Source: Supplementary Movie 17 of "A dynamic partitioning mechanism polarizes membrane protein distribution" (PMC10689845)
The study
The authors film proteins of the plasma membrane in living cells, mainly the amoeba Dictyostelium discoideum, and ask how they come to be distributed over the membrane while waves of signalling activity travel across it.

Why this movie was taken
It is part of a set of photoconversion experiments that follow a chosen patch of molecules. The protein should be PKBR1, a kinase attached to the membrane by a lipid (myristoyl) group; this is inferred from the order of movies in the text, as the frames carry no protein label. It is fused to KikGR, which changes from green to red emission under 405 nm light. Cells were electrofused into giant cells and imaged by confocal microscopy at their very bottom, substrate-attached surface. A region just ahead of a travelling wave was illuminated once. Left panel, green: unconverted protein. Right panel, magenta: converted protein. Frames are 7 s apart; the clock (mm:ss) begins at -00:07 and the last frame reads 01:38. The first and last frames show different cells, so more than one recording seems to be joined and the clock probably restarts. Scale bar 10 µm.

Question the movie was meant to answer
What happens to the converted molecules over time as waves travel over this surface?

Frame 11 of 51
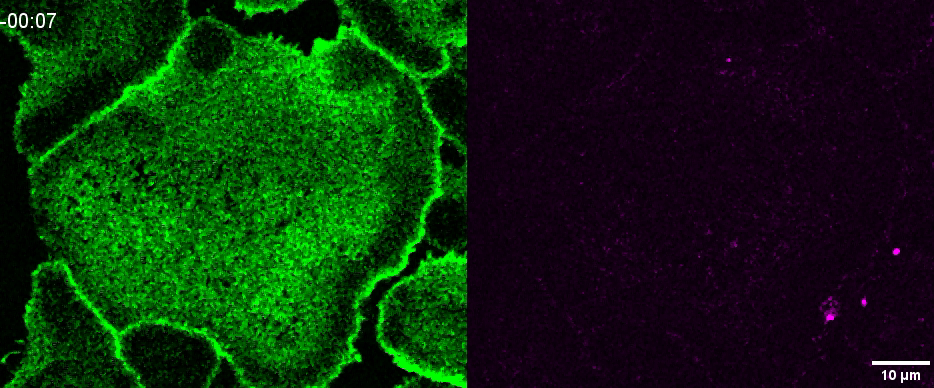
The giant cell, several amoebae fused into one, presses a broad sheet of basal membrane against the glass. In such cells, waves of Ras, PI3K and actin activity are known to sweep this sheet, switching membrane from a resting "back" state to an active "front" state and back again. PKBR1, an Akt-like kinase, is anchored to the inner leaflet by its myristoyl group. A protein that thins out where a wave passes could detach into the cytosol and rebind elsewhere, or stay on the membrane and redistribute within it. Marking one patch ahead of a wave should help separate these: detached molecules would spread quickly through the cytosol, whereas retained ones should stay near their patch and rearrange along the membrane.

Seven seconds before time zero, the cell carries PKBR1 across most of its base, but with less in a band inside its right margin and in rounded areas near its upper edge. These are probably front-state zones, although no activity marker confirms this and membrane lifted off the glass would also look dim. The bright rim is probably side membrane seen edge-on. Converted PKBR1 is essentially absent; the few bright specks predate the flash and are probably autofluorescent vesicles. Wave direction cannot be read from one frame.

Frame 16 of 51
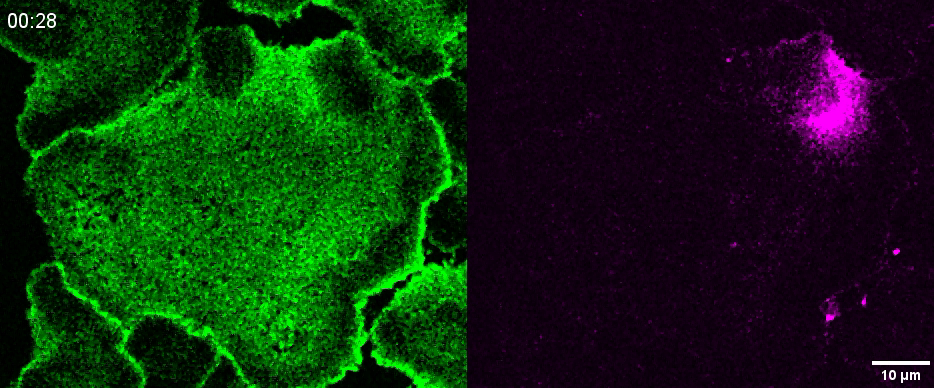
The converted PKBR1 is being excluded from an active zone while most of it stays close to where it was marked, which favours sideways redistribution within the membrane over release into the cytosol. At time zero the flash leaves a compact patch beside and partly over the PKBR1-poor area near the cell's upper right margin. The sudden loss of unconverted PKBR1 there has the outline of the patch, so it is mainly conversion itself and cannot be read as growth of the active zone. The converted molecules are the better guide here.

From about 14 s the patch hollows on the side facing that area, and by 28 s it is a crescent wrapping the area's outer and lower borders. Converted signal in the hollow falls by about a third while the arm toward the cell margin brightens, so molecules are probably displaced rather than simply lost or lifted off the glass.

The patch's lower edge blurs only slightly, from about 1.2 to 2.4 µm, an effective spread near 0.1 µm²/s. That is a few times faster than transmembrane proteins in this amoeba (about 0.02 µm²/s, PMC10022678) but far slower than free cytosolic protein. A faint haze appears nearby and along the upper rim, with no rise across the rest of the base. Short-range unbinding and rebinding remains possible, and saturation prevents a molecule count. The PKBR1-poor area at the upper left also enlarges.

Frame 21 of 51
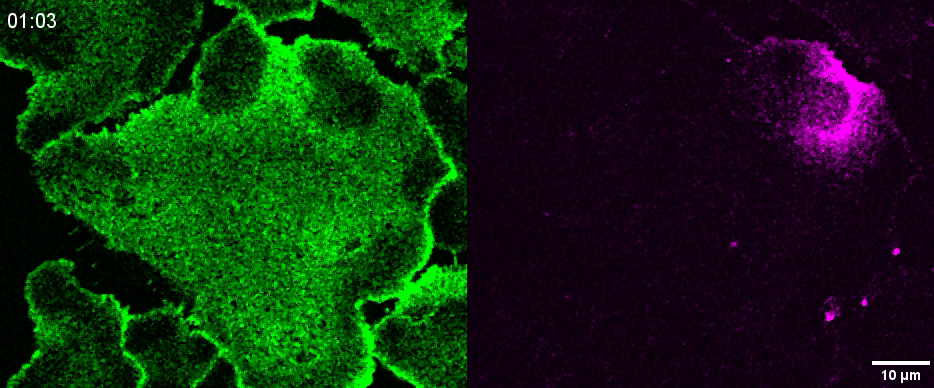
The PKBR1-poor zone near the upper right margin slowly grows and rounds up, and the converted molecules are reshaped around it. Their crescent becomes a thinner arc along its outer and lower borders, with a weaker haze reaching its far side, while converted signal inside the zone falls to about half its starting level. A minute after marking, most of the detectable signal still lies beside this zone, with no rise across the rest of the base. Free cytosolic protein would be expected to spread much farther in that time, so sideways movement in the membrane, perhaps with brief local unbinding, remains the better explanation. The haze suggests slow diffusion; molecules are still mobile.

Elsewhere, the upper left PKBR1-poor lobe pushes outward, and the weakly depleted left corner, already dimmer before marking, deepens and spreads over the left tip. The depleted band inside the right margin breaks up into separate rounded zones. After 49 s the PKBR1-rich lower left margin retracts, leaving thin threads, probably retraction fibres. Protruding depleted lobes and a retracting rich edge fit front and back states. In companion recordings from this study, PKBR1 drops by almost half where a PIP3 reporter is high, while the receptor cAR1 dims by only about a tenth, so membrane lifting alone is unlikely to produce such zones.

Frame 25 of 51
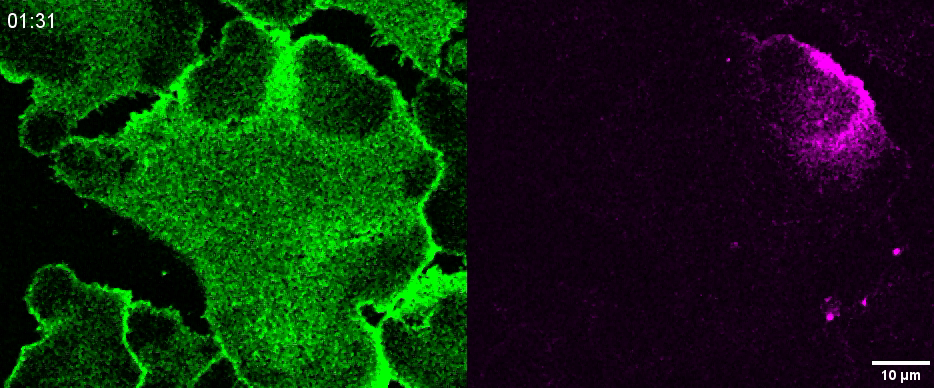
The PKBR1-poor zone beside the marked patch keeps expanding until it nearly fills the upper right lobe, and the converted molecules are being thinned and pushed outward with it. Between 63 and 91 s their lower arm fades and blurs into a broader haze below the zone, probably by diffusion into PKBR1-rich membrane, while the outer arm stays concentrated as a narrow band on the cell margin. Side membrane seen edge-on could exaggerate that band. Converted signal inside the zone stops falling and still stands at roughly a third of the border's, so exclusion is clearly partial: the active membrane lowers PKBR1 density rather than barring it. The rest of the base still gains no clear signal, which continues to argue against wholesale release into the cytosol.

Between the two upper lobes, unconverted PKBR1 is confined to a narrowing, bright strip. The lower left margin keeps retracting, with its fibres reduced to small remnants on the glass. The left tip also withdraws while remaining depleted, so the earlier pairing of depletion with protrusion does not hold everywhere; local lifting may contribute there.

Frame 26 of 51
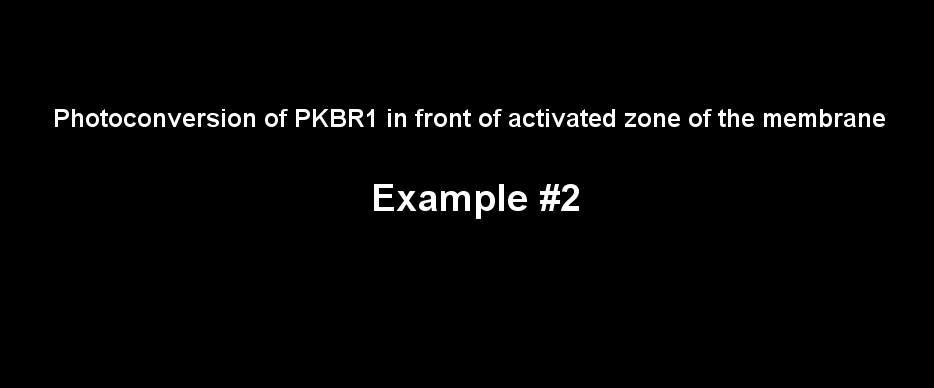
The first giant cell's record ends at 91 s, and this title card shows no cell, so nothing here reports a change in its membrane. Its last view left converted PKBR1 still concentrated at the margin and around the depleted zone, so how the molecules behave once that zone returns to the resting state remains unseen.

The card does name the protein as PKBR1, settling what had been inferred. It also says the patch was marked in front of an "activated zone", so the authors read such zones as front-state membrane, as the earlier notes guessed; this is their interpretation, not an independent activity signal.

A second example will test whether the behaviour repeats. If PKBR1 is partitioned sideways, marked molecules should again leave an advancing zone and gather at its border; release into the cytosol should instead dim the patch and raise signal across the base.

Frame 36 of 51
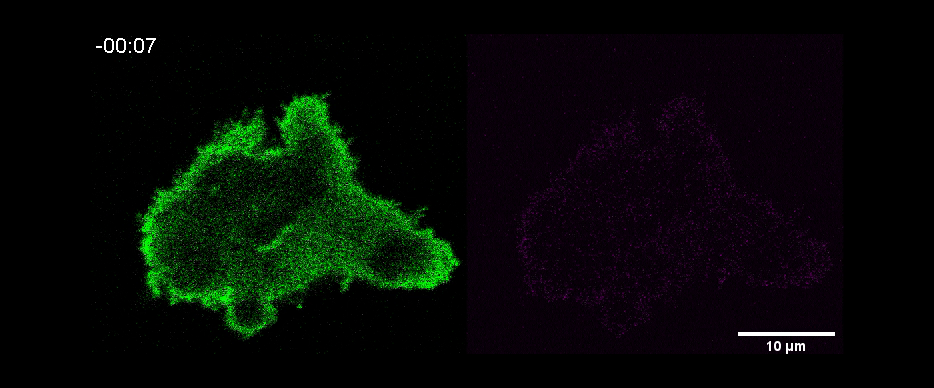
This second giant cell is caught 7 s before marking, with much of its basal membrane already low in PKBR1. A broad depleted area fills the left and centre of the base, and a smaller one occupies the right lobe. PKBR1 remains denser in the membrane between them and along most of the ragged margin. If depletion marks the front state, as the title card implies, activity already covers much of this base. Its direction cannot be read from one frame, and lifting of the base could also dim the centre.

A short, bright streak lies on the lower border of the large depleted area. It may be PKBR1 squeezed between two zones, like the strip in the first cell, or a membrane fold that doubles the signal.

Converted PKBR1 is nearly absent; its faint cell-shaped background, probably bleed-through or slight prior conversion, is the baseline against which any later spread across the base must be judged.

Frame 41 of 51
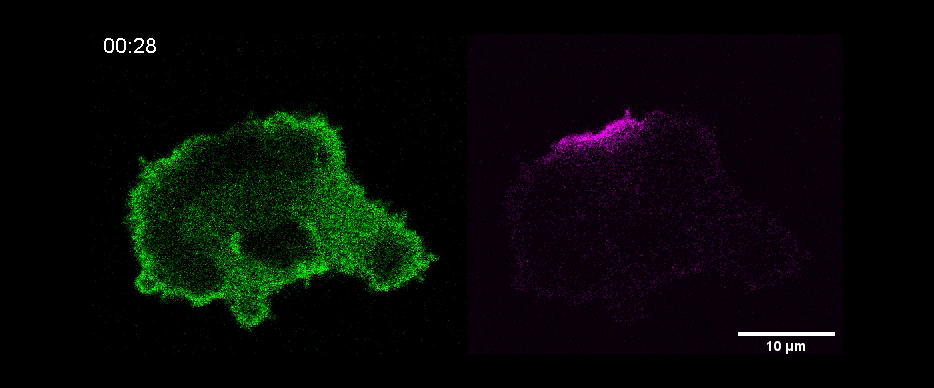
The second cell repeats local retention: the converted molecules stay as a band on the cell border beside a large PKBR1-poor zone instead of vanishing from the membrane. The flash marks a PKBR1-rich flap that already lies at the margin outside this zone, so the gap in unconverted PKBR1 there is mainly conversion, not the zone reaching the edge. By 7 s the patch is thinner mainly because the flap's outer edge pulls in while its inner edge holds still. From 14 s its inner edge moves outward by about 1 µm as the zone's side advances, and by 28 s the band has lengthened from about 6 to 10 µm along the margin. This fits lateral displacement, although weaker than a full sweep, and edge-on membrane may exaggerate the band.

A faint haze spreads a few micrometres into the zone behind it, fading with distance, while membrane more than about 10 µm away stays near its pre-flash level. That favours slow diffusion over release into the cytosol. The cleft between the upper lobes fills, consistent with front-driven protrusion.

Meanwhile, a new depleted zone opens beside the former bright streak and rounds up, with PKBR1 dense along its lower border, making squeezing likelier than a fold. Unconverted PKBR1 partly refills the older zone's centre, probably as it returns toward rest; any converted signal joining it is close to background, suggesting that nearby unmarked molecules supply most of the refill.

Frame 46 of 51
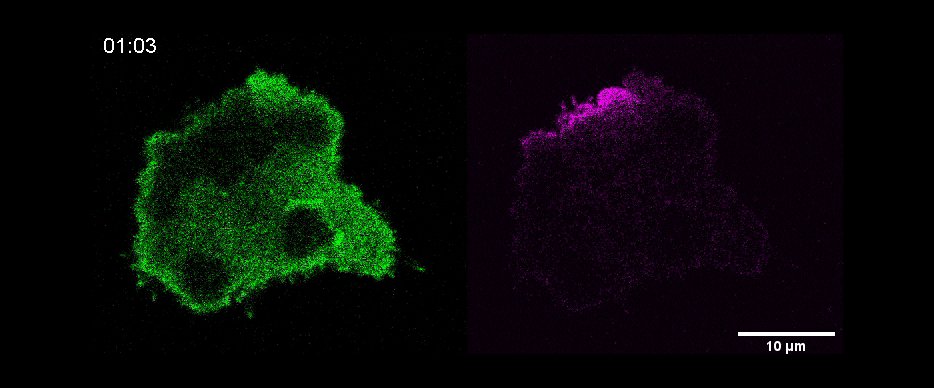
The active zones now travel and recover across the base, while the converted PKBR1 stays mostly at the margin. The depleted zone beside the former streak is refilled from behind between 35 and 49 s as its remaining part shifts toward the right lobe, rounding up under a dense PKBR1 border by 63 s. This fits a wave whose rear returns to rest while its front displaces PKBR1. The right lobe's depleted area refills within about 14 s. As the old large zone recovers at its centre, its remnants persist as a band behind the marked margin and a pocket at the lower left that rounds up. Recovering membrane within about 9 µm of the mark gains a faint converted signal by 56–63 s; farther away none appears, so unmarked neighbours probably supply most of the refill.

The marked band moves outward with the upper margin, broadens by 49 s with a haze behind it, then becomes spiky and gathers into a bright knob, perhaps a folded protrusion. Total converted signal in this plane rises about 1.6-fold from 28 to 63 s, too much for lateral sliding within the basal membrane alone. Marked membrane from the cell's side, also crossed by the flash, is probably settling onto the glass, so brightness is not a molecule count. Weak signal spreads along the left margin, probably by diffusion. An adjacent PKBR1-rich bulge, emerging by 42 s, gains only weak signal nearest the band, suggesting slow local mixing. It also shows that an advancing edge need not be PKBR1-poor.

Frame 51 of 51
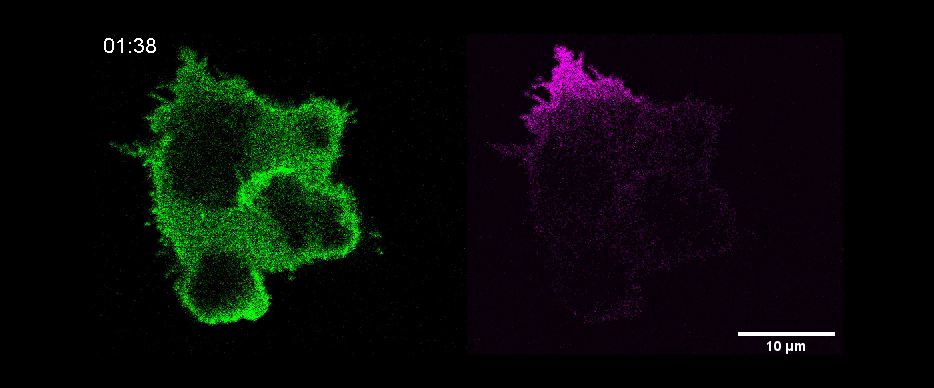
The front-state zone in the right lobe displaces PKBR1 first toward the margin, then back toward the cell's interior. Unconverted PKBR1 piles up along its right border at 70–77 s. The pile-up relaxes by 84 s, then a dense crescent forms on the opposite, inward side at 91–98 s as the zone spreads there and its middle partly refills. This crescent gains little or no converted signal above bleed-through, so local unmarked molecules probably build it. The lower zone meanwhile bulges outward as a rounded lobe with PKBR1 dense at its edge.

The marked molecules travel with the upper margin. Their bright knob opens into a broad lobe by 77 s, so it was more likely a new protrusion than a fold; by 98 s they fill a tapered, spiky cap beside the large depleted zone. A small outpocket at the left corner, appearing at 70–77 s, also carries marked PKBR1 before thinning to a thread. Total converted signal in this plane is now more than twice that at 28 s, so marked membrane is probably still being added from the cell's side, and retention cannot be counted.

Haze crosses the large zone and reaches the PKBR1-rich membrane behind it, detectable to nearly 10 µm from the cap, with no rise beyond that. Most signal remains near the margin, favouring lateral partitioning with slow mixing over cytosolic release. Brief local unbinding remains possible, and full recovery of the marked region is not seen.

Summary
In these giant *Dictyostelium* cells, PKBR1 is partitioned along the basal membrane: it thins out in moving zones that the authors call activated and stays dense in the membrane between them. In cell 1, the patch marked at 0 s hollows from about 14 s and forms a crescent by 28 s. It wraps the growing zone at 63 s, and by 91 s its inner arm has blurred while its marginal arm remains. In cell 2, the mark falls on a PKBR1-rich flap at the upper margin; it thins by 7 s, mainly as the flap pulls in, lengthens along the margin by 28 s, and fills a spiky cap by 98 s. Meanwhile, new zones open, shift and recover; one refills from behind between 35 and 49 s.

Lipid-anchored PKBR1 probably moves sideways because it interacts differently with front-state and resting membrane, while diffusion slowly mixes it. Such sorting could keep the kinase in resting membrane without releasing it into the cytosol. This movie carries no activity marker, but in companion recordings (Supplementary Movies 1 and 6) PKBR1 falls by almost half where a PIP3 reporter is high, while cAR1 dims by only about a tenth. Membrane lifting is therefore unlikely to explain the zones, though it could deepen some.

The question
As zones expand, converted PKBR1 thins within them and collects at their borders, with most signal remaining near the marked site for over 90 s. Frames 12–25 show this most clearly in cell 1; in frames 37–51 of cell 2 the mark starts at the margin and mainly stays there. Exclusion is partial: cell 1's zone still holds roughly a third of the border's converted signal at 91 s. In cell 2 a haze reaches nearly 10 µm, with no rise beyond; in cell 1 the distant base is flat throughout. This argues against wholesale cytosolic release and favours lateral displacement with slow diffusion, near 0.1 µm²/s at cell 1's lower patch edge.

The movie answers the question partly. The flash itself removes unconverted signal inside the patch, so early zone growth there must be read from the converted molecules. Saturation prevents counting, and cell 2's total converted signal more than doubles between 28 and 98 s, probably as marked side membrane settles onto the glass. Brief local unbinding remains possible. Neither recording clearly follows the main marked pool back into recovered membrane.

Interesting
First, PKBR1 forms dense crescents at zone borders, notably in cell 2 at 63, 70–77 and 91–98 s. Displacement may outpace diffusion, or borders may bind PKBR1 or hold folded membrane. The enrichment is clear, its cause uncertain. An inert membrane dye in the same cell and single-molecule tracking would distinguish these.

Second, recovering zones in cell 2 refill mainly with unconverted PKBR1. Membrane within about 9 µm of the mark gains a faint converted signal, whereas farther zones gain none. Nearby unmarked molecules probably supply most of the refill, though the unmarked cytosolic pool could contribute. My confidence is moderate. Marking a patch beside a recovering zone, or just behind a wave, would test this.

Third, PKBR1 depletion does not map simply onto edge movement. Cell 1's depleted left tip withdraws, while cell 2's PKBR1-rich bulge and marked cap extend outward. Signalling state and edge motion may be partly uncoupled, although lifting or a lag could explain this. My confidence is low to moderate. Imaging PKBR1 with a PIP3 or Ras reporter and an F-actin marker, plus interference reflection for adhesion, would test it.

